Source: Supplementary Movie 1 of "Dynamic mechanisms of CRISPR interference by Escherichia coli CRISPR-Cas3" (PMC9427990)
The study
The authors rebuild the E. coli type I CRISPR-Cas3 system from purified proteins. They use biochemical assays and high-speed atomic force microscopy (hs-AFM) to study how the RNA-guided complex EcoCascade and the helicase-nuclease EcoCas3 act on DNA.

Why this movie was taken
It looks at EcoCascade with its crRNA on DNA, in the experiment without EcoCas3. The linear dsDNA (given as 645 bp in the text, 674 bp in the figure legend) carries a target site with a 5'-AAG-3' PAM, 219 and 423 bp from its two ends. It lies on a mica-supported lipid bilayer; EcoCascade (about 20 nM final) is added during imaging, at about 30 °C. There are no cells and no fluorescence: brightness reports height. Green triangles mark EcoCascade. Two panels show the same field; the right one appears to be a filtered, higher-contrast version (not stated). The printed clock runs from 0.00 to 53.50 s, 0.25 s per frame. The matching figure gives a 200 × 200 nm scan, 80 × 80 pixels.

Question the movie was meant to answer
How does EcoCascade behave on a DNA molecule carrying its target site, and where on the DNA is it found over time?

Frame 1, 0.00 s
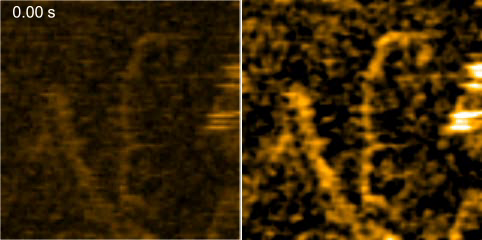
The system is the target-recognition half of an *E. coli* type I CRISPR defence, rebuilt from purified parts. EcoCascade is a multi-subunit Cas protein complex wrapped around a crRNA. From other work, it samples DNA for a PAM, here 5'-AAG-3', then opens the neighbouring duplex so that the crRNA pairs with one strand and displaces the other, forming an R-loop. A full R-loop normally recruits the helicase-nuclease Cas3. With EcoCas3 absent, the DNA should not be degraded, which isolates how EcoCascade searches and binds: whether it slides, hops or lands directly, and whether it stays at the target, about one third of the way along.

At this moment the DNA looks unoccupied. Duplexes lie on the lipid bilayer as low, thin ridges; the central one runs fairly straight, hooks at one end, and has no tall particle on it or marker beside it. Its visible path, roughly 180 nm, is close to the 220 nm or so expected for 645 bp, though its other end is unclear. A much taller, streaked object sits off this DNA at the field's edge. It is probably protein, perhaps EcoCascade, moving faster than the tip scans, but it is unmarked, so its identity and any DNA contact remain open.

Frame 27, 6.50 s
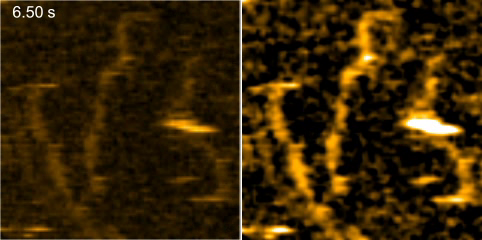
A third DNA molecule probably already carries EcoCascade. The tall particle left unresolved earlier now has thin DNA arms leaving it on both sides, so it sits at an interior site rather than drifting free. The lower arm emerges by about 2.25 to 3.25 s, and by 5.50 s the duplex clearly bends at the particle. Other work shows that Cascade bends DNA when it binds, which would fit, though thermal flexing could contribute.

The particle moves inward by roughly 30 nm with its arms, so DNA and protein seem to diffuse together on the bilayer; sliding along the DNA is not needed to explain this. With both DNA ends uncertain, its site cannot yet be matched to the target, nor an R-loop inferred.

The central DNA flexes and shifts but gains no lasting particle. Brief tall streaks elsewhere, including one beside the left DNA at 4.25 s and three across the central duplex at 5.75 s, may be loosely held or passing protein, but none shows stable binding.

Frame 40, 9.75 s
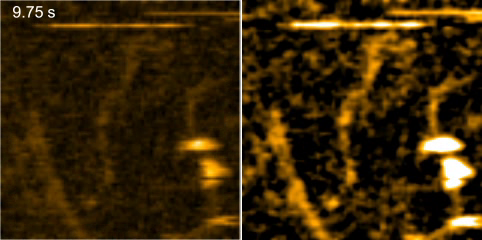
EcoCascade now appears in two modes: stable retention on one DNA and brief visits elsewhere. The particle on the right-hand DNA stays between its two arms in every view while the arms swing around it, so it is held rather than passing. At about 7.0 s, when most of this duplex is visible, the upper arm measures roughly 55 nm and the lower roughly 130 nm. That is close to the one-third/two-thirds split expected for the target, so probably it is target-bound, although the far end of the long arm runs up to the central duplex, and height alone cannot show strand opening.

The central DNA carries a tall particle for only about half a second, at 8.00 and 8.25 s, roughly a third of the way from its hooked end. At 8.50 s the whole duplex is bare, at 8.75 s a particle sits near the other end, and by 9.00 s that is gone too. The bare view in between argues against one complex sliding from site to site; release and a separate landing, by the same or another complex, fits better. If the first site is the target, reaching it need not mean locking on, perhaps because PAM contact or crRNA pairing failed.

Extra particles also touch the occupied DNA's longer arm at 7.5 and 9.75 s, the latter close to the retained complex; lasting binding is not yet shown.

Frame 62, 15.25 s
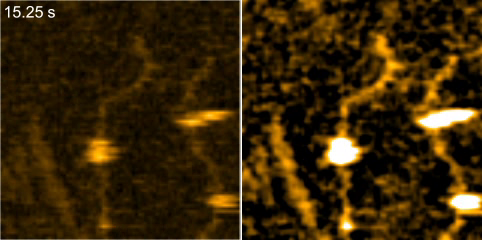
EcoCascade now occupies the central DNA continuously without settling on it. This duplex is bare from 10.75 to 12.25 s. From 12.50 s every view shows tall protein on it: first a particle about a third of the way from its lower end, plus one near that end, then a particle about 60 nm higher at 13.00 s, near the middle at 13.50 s and low again at 14.00 s. At 14.25 s streaks line the upper arm while protein sits at the lower end, and at 15.25 s a compact particle is again roughly a third of the way from that end. Sliding, hopping and exchange between complexes all fit such jumps. The site visited at 8.0 s lay a third from the opposite, hooked end, so with one target per DNA these positions show no consistent target preference. The duplex runs nearly straight through the current particle, so a stable bend is not evident.

On the right-hand DNA, the retained complex breaks into streaks from 12.25 to 12.75 s, then is compact at the same interior region by 13.00 s. It is probably held but mobile there, although detachment and rebinding is possible, so the R-loop inference stays tentative. Further particles visit its longer arm at changing positions, probably nonspecifically.

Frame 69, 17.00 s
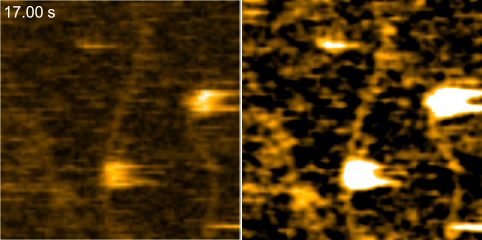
EcoCascade on the central DNA is now probably scanning along the duplex. A single tall particle shifts about 25 nm up the strand by 15.50 s and reaches the upper third by 15.75 s. It is back near the middle at 16.00 s and in the lower half at 16.75 and 17.00 s. These back-and-forth steps of roughly 25 to 40 nm per 0.25 s, always on the DNA, fit thermally driven one-dimensional diffusion or short hops, with the complex sampling PAMs without forming a stable R-loop. At 16.25 s separate streaks lie on both the upper and lower duplex, and at 16.50 s only a faint streak remains, so brief release and rebinding, or exchange with another complex, is possible. The particle passes through both one-third regions without staying, so neither can yet be called the target.

On the right-hand DNA, the retained complex keeps its place between the two arms while the DNA drifts and flexes, and visitors on the longer arm keep changing position. This contrast strengthens the case for specific binding there. Both occupied duplexes show no clear break.

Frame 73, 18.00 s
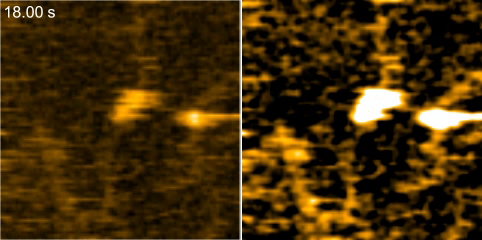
EcoCascade on the central DNA is still moving along the duplex, but its steps shorten as it nears the middle. A single compact particle climbs about 40 nm from the lower half by 17.25 s, then about 20 nm by 17.50 s, when bare duplex runs out of it on both sides. At 17.75 s its signal breaks into a main spot slightly higher plus thin streaks down the same strand, and at 18.00 s it is elongated along the DNA axis. The protein probably moved while the tip was scanning, though a second complex could contribute. This fits continued one-dimensional diffusion or short hops; the slowing may be chance, and one second is too short to infer target capture.

On the right-hand DNA, the retained complex shifts only about 10 to 15 nm, together with its arms. At 17.25 and 18.00 s these meet at a clear angle, supporting a bend at the binding site, whereas the visitor on the longer arm is gone by 17.25 s.

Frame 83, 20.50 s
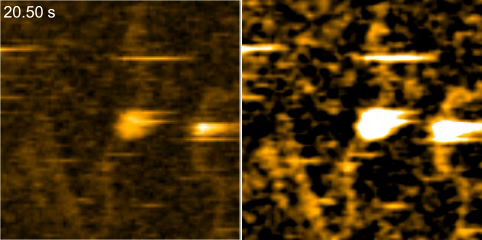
EcoCascade on the central DNA slows down but is not held: the occupied stretch empties once within this interval. A particle sits in the upper-to-middle duplex from 18.25 to 18.75 s, with net steps of only about 10 nm, against the earlier 25 to 40 nm. At 18.50 s its arms measure roughly 55 and 125 nm, near the target's one-third split, and the lower arm leaves at an angle. At 18.75 s a second complex sits about 45 nm higher on the same DNA.

At 19.00 s the duplex is bare through both of these sites, and the only large particle on it is at its lower end, roughly 115 nm below. By 19.25 s a particle is back in the upper-to-middle part, elongated along the strand, and it remains there to 20.50 s, drifting toward the middle while streaks touch the lower arm at 19.75 s. A fast round trip by one complex is conceivable, but with two complexes just seen, release and replacement is at least as likely. The particles before and after 19.00 s therefore need not be the same molecule, and early target engagement or an R-loop is not established. The right-hand complex stays between its arms.

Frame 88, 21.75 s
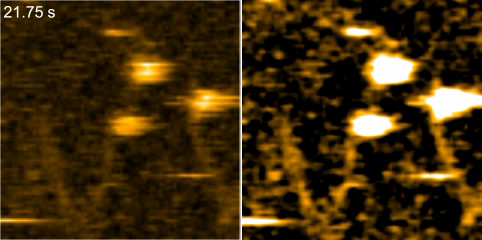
EcoCascade on the central DNA now looks held, and a second complex has joined it on the same duplex. The first particle wanders only about 10 nm in 1.25 s, with DNA leaving it on both sides. The upper arm is clearly bare at 21.00 s, then carries a separate complex by 21.25 s, about 37 nm above the first. Direct landing from solution fits, though fast sliding from the upper end within one scan is possible. The newcomer shifts along the arm, widening the gap to roughly 49 nm by 21.75 s. With only one target per DNA, at least one complex must be off-target, probably the newcomer.

At 21.00 s the duplex bends at the first complex. Its lower arm is about 65 to 75 nm, while the upper is at least 90 nm and may leave the field. The earlier upper-third assignment at 18.50 s therefore looks doubtful; a lower-third target fits better, but R-loop formation remains unproven.

The right-hand complex shifts about 20 nm while staying attached to its lower arm.

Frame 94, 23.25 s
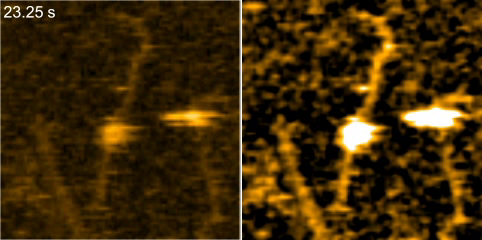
EcoCascade on the central DNA keeps its interior position, while the other complexes on this duplex prove transient. The newcomer on the upper arm is gone by 22.00 s, leaving that arm bare, and a tall particle near the lower end at 22.75 s is gone by 23.00 s. This difference in dwell time fits brief nonspecific sampling around a more strongly held complex.

The retained complex still moves, however. It looks near the middle of the visible duplex at 22.50 s, breaks into streaks at 23.00 s, and is compact again at 23.25 s, with arms of roughly 60 and at least 110 nm. That matches a lower-third target, but the lower arm appears about 25 nm shorter than at 22.50 s. "Held" was therefore probably too strong; short slides around the target, or release and rebinding, remain possible, and an R-loop is unproven.

The right-hand complex persists and shifts about 15 nm at the end, its lower arm staying nearly in place, so flexing or local sliding could contribute.

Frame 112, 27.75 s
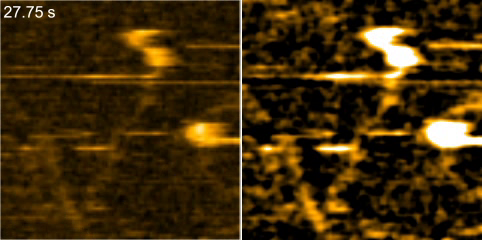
EcoCascade on the central DNA alternates between ranging along the duplex and pausing on it, so the earlier reading of a complex held at its target now looks wrong. From its lower-half position, the tall particle is about 45 nm higher at 24.00 s and higher still at 24.25 s. It shows only as a weaker streak, with a second spot below, at 24.75 s, then appears near mid-duplex by 25.00 s. There it stays until 26.50 s, drifting by steps of only about 6 nm, before it is about 45 nm higher at 26.75 s and at the hook by 27.00 s, leaving the stretch below largely bare. This reversing, DNA-following path fits sliding or short hops without a stable R-loop, though exchange between complexes could produce some jumps. The pause ends, so short steps alone do not show target binding; a strong off-target PAM contact is one possible cause.

By 27.75 s two joined lobes, about 20 nm apart, follow the hooked end. They are probably two complexes, or one that moved during the scan.

The right-hand complex stays at its interior site, shifting about 20 nm by the end. Its persistence since about 6.5 s favours specific binding there, although an R-loop remains an inference.

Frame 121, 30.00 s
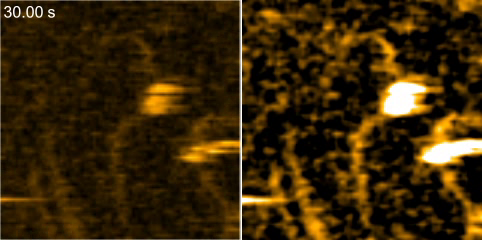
EcoCascade stays on the upper half of the central DNA, moving back and forth over a shorter stretch than before. The particle is below the bare hook at 28.00 s, close to or within it from 28.50 to 29.25 s, and below it again by 30.00 s. It drops about 45 nm in the last second. The lower DNA end drops too, by nearly 20 nm, so only about 30 nm of that is probably movement along the duplex.

With most of the duplex visible at 28.00 and 30.00 s, the arms measure roughly 85 and 130 to 140 nm, close to the target's one-third split from the hooked end. That makes the earlier preference for a lower-third target doubtful. The complex may be sampling its target region, but its mobility argues against a stable R-loop.

The two lobes seen at 27.75 s were more likely one moving complex, because the signal is compact by 28.50 s and again after breaking up at 29.50 s.

The right-hand complex stays between its arms.

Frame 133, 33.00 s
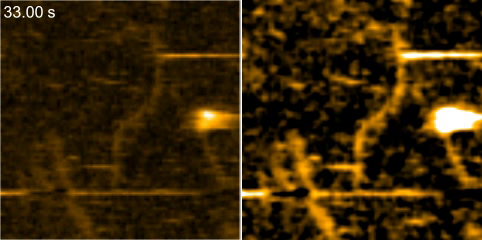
EcoCascade leaves the central DNA after more back-and-forth movement, so its stay on the upper half did not end in stable target binding. The particle drops about 45 nm along the duplex by 30.50 s and about 25 nm further by 30.75 s, then breaks into streaks at 31.00 s and is back near the middle at 31.25 s. By 31.50 s a compact particle sits near the lower end, and from 32.00 s the visible duplex is bare for the first time since 12.25 s. Sliding or short hops followed by release, perhaps off the end, fits. However, extra protein signal at the lower end at 31.00 s means the 31.50 s particle could be a second complex.

The DNA shows no break afterwards, as expected without EcoCas3. It still curves while bare at 32.50 and 33.00 s, so the earlier use of bending as evidence of binding was weak. Streaks touch the lower end at 32.50 s, but no complex is retained; the single-line streaks at 33.00 s cannot be assigned to protein.

The right-hand complex persists. It shifts about 20 nm in the last 0.5 s with its lower arm still attached, but its upper arm is now unclear.

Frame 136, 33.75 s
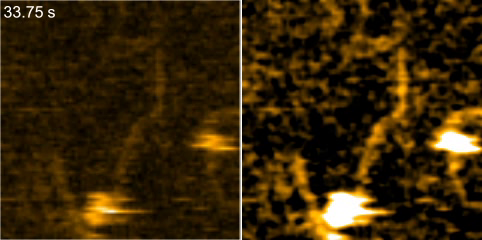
The right-hand EcoCascade keeps its hold on its DNA, while the central duplex stays bare along its visible length. The retained complex shifts about 10 nm up by 33.25 s, then roughly 30 nm down by 33.75 s. Its visible lower arm stays about 50 to 60 nm long and the arm's end drops too, so most of this is probably DNA and protein diffusing together rather than sliding. The upper arm, unclear at 33.00 s, curves away again from 33.50 s, confirming that the complex still sits at an interior site.

A new tall, streaked object, probably one or more EcoCascade complexes, appears within the last 0.25 s between the left DNA and the lower end of the central DNA. It touches or overlaps the left duplex and lies about 10 to 15 nm from the central duplex's visible end. Landing from solution or entry from outside the field could explain it. Its ragged signal suggests loose, mobile contact, so neither stable binding nor bridging of the two DNAs can be concluded yet.

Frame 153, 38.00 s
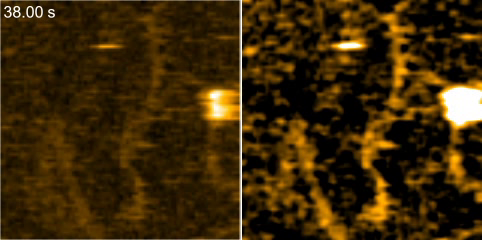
EcoCascade now touches the other DNAs only briefly, while the right-hand complex stays bound. The ragged object on the left duplex is gone by 34.00 s, leaving that DNA continuous and bare, so its contact lasted under about half a second. At 34.50 s tall streaks lie on the upper part of the central DNA, with thinner ones lower down. The duplex is bare in the views just before and after, so this is one passage of about 0.25 s, by one fast-moving complex or several. From 34.75 s the central duplex carries no retained particle, suggesting nonspecific sampling without R-loop capture.

The bare central DNA flexes into a deep curve and then an S-shape with no protein on it, so thermal motion alone can bend it substantially.

The right-hand complex rises about 35 nm, almost all in the last 0.25 s. Its lower arm stays attached and its end also seems to rise, favouring joint diffusion over sliding. Two peaks about 12 nm apart could mean a second complex or movement during scanning. Its upper arm is now uncertain.

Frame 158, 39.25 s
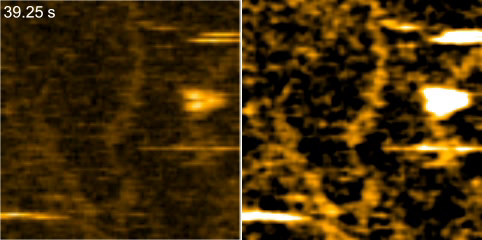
The right-hand EcoCascade remains bound at an interior site while the central DNA stays essentially unoccupied. The complex's two peaks merge into a single signal by 38.25 s, so the doubling at 38.00 s more likely came from one complex moving during the scan than from a second bound complex. Lobes return at 39.25 s, but still within one compact particle. Its lower arm persists, and a faint band rising from its other side by 39.25 s probably restores the upper arm that had become uncertain.

In the last 0.25 s this complex shifts about 15 nm inward, but the central duplex moves a similar distance the same way. That is probably shared sample drift, not sliding.

Streaks near the retained complex and the upper central DNA, none lasting between views, could be fast-moving protein or scan noise. The bare central DNA keeps flexing in an S-shape, and its lower end comes close to the left DNA with no retained complex there to suggest bridging.

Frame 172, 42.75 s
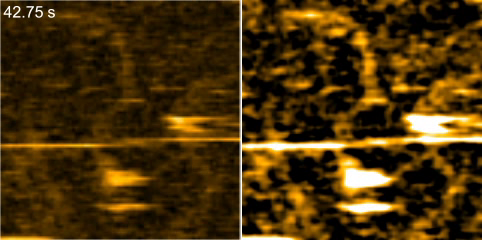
EcoCascade keeps revisiting the lower part of the central DNA without being retained there. A ragged tall particle touches its lower end and the adjacent left DNA in three successive views, 39.75 to 40.25 s, but is gone by 40.50 s, leaving the central duplex bare through 42.50 s. Three views at one spot make this a slightly longer contact, under about a second, which still suggests weak, nonspecific binding, not bridging. By 42.75 s a compact particle sits on or beside the faint lower arm, with a flatter signal about 24 nm below. It could be a second complex or the same one moving during the scan; binding is not yet shown.

The right-hand complex stays between two arms, both clear at 39.75 s. Its final inward shift is in the same direction as that of the central DNA, so at least part is probably shared drift. At 40.50 and 42.25 s its lower arm seems to continue for about 100 nm, reaching the field's edge at 42.25 s, so the 50 to 60 nm visible around 33 s was only part of it. This agrees with the long lower arm of roughly 130 nm at 7.0 s and keeps the one-third match plausible, unless another DNA overlaps.

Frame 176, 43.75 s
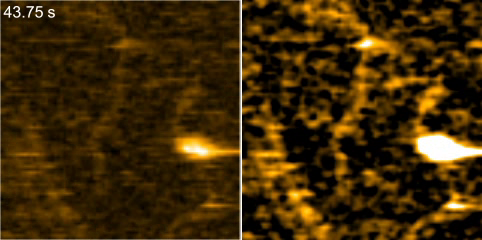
EcoCascade releases the lower part of the central DNA after another short visit. The two signals of 42.75 s become one ragged particle touching the lower arm at 43.00 s. By 43.25 s it is gone and the arm beneath is exposed, unbroken as far as it can be traced. One fast-moving complex or two would fit; either way, contact lasted about half a second or less, which favours nonspecific sampling over R-loop capture. A faint raised spot near the upper bend at 43.75 s could be the next visit, but it appears only once.

The right-hand complex remains bound and moves about 20 nm downward, mostly by 43.00 s. The central DNA's bend and the right DNA's upper arm barely move, and more upper arm seems exposed above the complex. Shared drift therefore explains this poorly; local sliding or flexing of the DNA is likelier. Thin spots near its faint lower arm at 43.50 and 43.75 s, roughly 28 nm apart, may be a second complex passing quickly, or scan noise.

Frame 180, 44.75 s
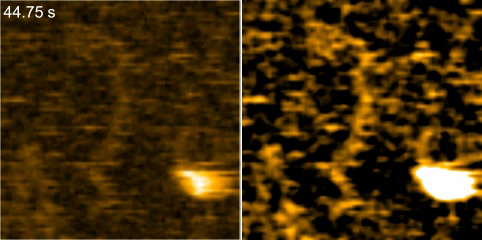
A second EcoCascade probably joins the retained complex on the right-hand DNA. The retained signal broadens at 44.25 s, splits into two peaks about 15 nm apart at 44.50 s and is a single large mass at 44.75 s. Its height summed over area is about 1.6, 2.4 and 2.1 times the value typical since 35 s, while the height of the bare DNA is unchanged. Earlier broadenings of this size lasted one view, as movement during scanning would; this one is sustained, so a second complex held beside the first is likelier. A streak crossing from the central DNA's lower arm toward it at 44.00 s is gone by 44.25 s and may have been the arriving protein, though that link is a guess. With one target per DNA, at least one of the two must be off-target.

The joint mass moves about 30 nm downward, mostly between 44.50 and 44.75 s, when the central DNA's bends shift a similar way, so this is probably largely shared drift. DNA is faint on both sides, so the arm lengths cannot test the target match.

The raised spot at the central DNA's upper bend is gone by 44.00 s, so it was not retained. That duplex looks interrupted just above its lower end at 44.25 s but nearly continuous again by 44.75 s, which argues against cleavage, as expected without EcoCas3.

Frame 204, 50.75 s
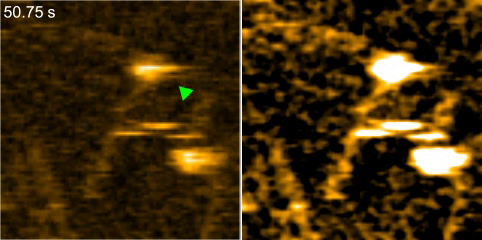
A second EcoCascade probably transfers from the right-hand DNA to the central DNA and settles there. Through 47.50 s the right-hand signal stays at about 2.4 times its usual size, fitting two complexes side by side, while the central duplex carries no retained complex. At 47.75 s the right-hand mass breaks into several peaks, a thin tall trail runs from it across the roughly 50 nm gap to the central DNA, and short streaks continue up that duplex; the authors' open marker points to where the trail meets it. By 48.00 s the right-hand signal is back to single size and a compact particle sits at the central DNA's upper bend, now with a filled marker. One loss matched by one gain in the same 0.25 s fits a complex that crosses and then slides or hops along the strand faster than the tip scans. Unrelated release and landing at the same moment is possible but less likely.

From 48.00 to 50.75 s the new particle stays within about 15 nm, with DNA leaving it on both sides. The arms measure roughly 65 and 125 nm, the one-third split expected for the target, so this is probably target engagement, and the earlier lower-third assignment now looks wrong. Bending sharpens at the particle by 50.75 s, but this DNA also hooked there while bare, and under three seconds cannot establish an R-loop.

The remaining right-hand complex is compact and moves about 20 nm upward, keeping both arms. Streaks between the two DNAs at 50.75 s are probably mobile extra EcoCascade.

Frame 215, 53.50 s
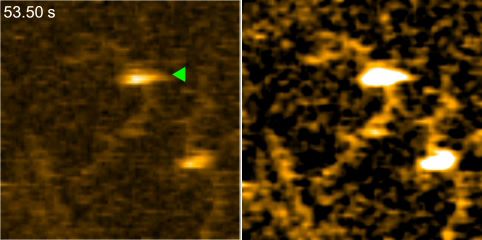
EcoCascade stays on the central DNA to the end of the movie, which strengthens the case for target engagement. It is present in every view since 48.00 s, at least 5.5 s, and the movie ends before it leaves. It rises about 12 nm, wobbles, then drops about 24 nm after 52.00 s. The lower arm's bend often shifts with it, so much of this motion is probably the DNA moving rather than sliding. Its typical step is about 7 nm per 0.25 s, against about 27 nm while scanning at 12.5 to 18 s. Short steps are not decisive, because pauses near mid-duplex at 20.25 to 22.5 s and 25.0 to 26.5 s were just as steady and ended. The position adds weight: exposed arms of about 60 and 100 nm near the end stay close to the one-third split, although their sum is short of full length. The DNA turns sharply at the complex, but an R-loop is still only inferred.

The right-hand complex keeps both arms and its single size after the likely transfer, but the arms reach the field's edge at times, leaving its target match untested here. The streaks between the DNAs are gone by 51.25 s, and the single-line streak at 53.00 s may be scan noise.

Overall, long retention contrasts with brief, mobile sampling, and neither occupied DNA shows a lasting break, as expected without EcoCas3.

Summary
EcoCascade is a crRNA-guided protein complex. From other work, it searches DNA for a PAM, pairs its crRNA with the adjacent strand to form an R-loop, and then recruits Cas3. Without EcoCas3, this movie isolates search and binding. The central DNA starts bare (0.00 s) and is visited for about half a second at 8.0 s. From 12.50 to 31.75 s every view shows EcoCascade on it: moving back and forth in steps of about 27 nm per 0.25 s, pausing near mid-duplex at 20.25 to 22.5 and 25.0 to 26.5 s, working the upper half at 27 to 30 s, and leaving by 32.0 s. This was not all one molecule: the upper and middle duplex is bare at 19.00 s, and two complexes are present at 18.75 and 21.25 to 21.75 s. Short visits follow (34.50, 39.75 to 40.25, 42.75 to 43.00 s). On the right-hand DNA, a complex traceable to an interior site by about 6.5 s persists to the end, probably as one molecule. A second complex probably sits beside it from about 44.5 to 47.5 s, crosses to the central DNA at 47.75 s, and stays at that DNA's upper bend from 48.00 to 53.50 s. Neither occupied DNA shows a lasting break.

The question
Partly answered. EcoCascade lands on DNA, moves along it, releases, probably passes between neighbouring duplexes, and is sometimes retained. On the central DNA it appears at the lower end, middle and upper half (12.50 to 31.75 s), then stays near the upper bend for at least 5.5 s, to the end of the movie. The authors' marker is open at the crossing (47.75 s) and filled from 48.00 s. Arms of about 65 and 125 nm at 48.00 to 49.75 s fit the one-third target well. The right-hand complex shows the longest retention; its arms of about 55 and 130 nm at 7.0 s also fit, but later run faint or off-field. Target binding is therefore likely on both; R-loop formation is not shown, sliding cannot be separated from hopping or exchange, and the two DNA ends cannot be told apart.

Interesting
First, EcoCascade may reach its target by transfer between DNAs. At 47.75 s a tall trail links the right-hand complex to the central DNA; within 0.25 s the right-hand signal falls from about 2.4 times normal to normal, and the central DNA gains a complex. Confidence is moderate: coincident release and landing cannot be excluded, and confinement on the bilayer may favour transfer. Test: two-colour single-molecule tracking on DNA pairs at set spacing.

Second, EcoCascade reached the probable target region of the central DNA around 28 to 30 s, yet left. Many target encounters may fail before R-loop locking. In single-molecule work on another Type I Cascade, recognition per encounter could be as low as about 1% without negative supercoiling, locking was slow, and the target was revisited several times per binding event [PMC10281945]. The linear DNA here should hold no supercoils. Confidence is moderate to low, because the DNA ends are uncertain. Test: end-labelled DNA, PAM or seed mutants, and dwell-time distributions by position, including the mid-duplex pause site.

Third, the bare central DNA already hooks at its upper end (0.00 s) and bends there just before capture (47.25 s), and the late complex settles at that bend. Curvature might help EcoCascade engage, or the overlap may be chance. Confidence is low. Test: move the target relative to an intrinsically curved sequence, and compare bend angles before and after binding.

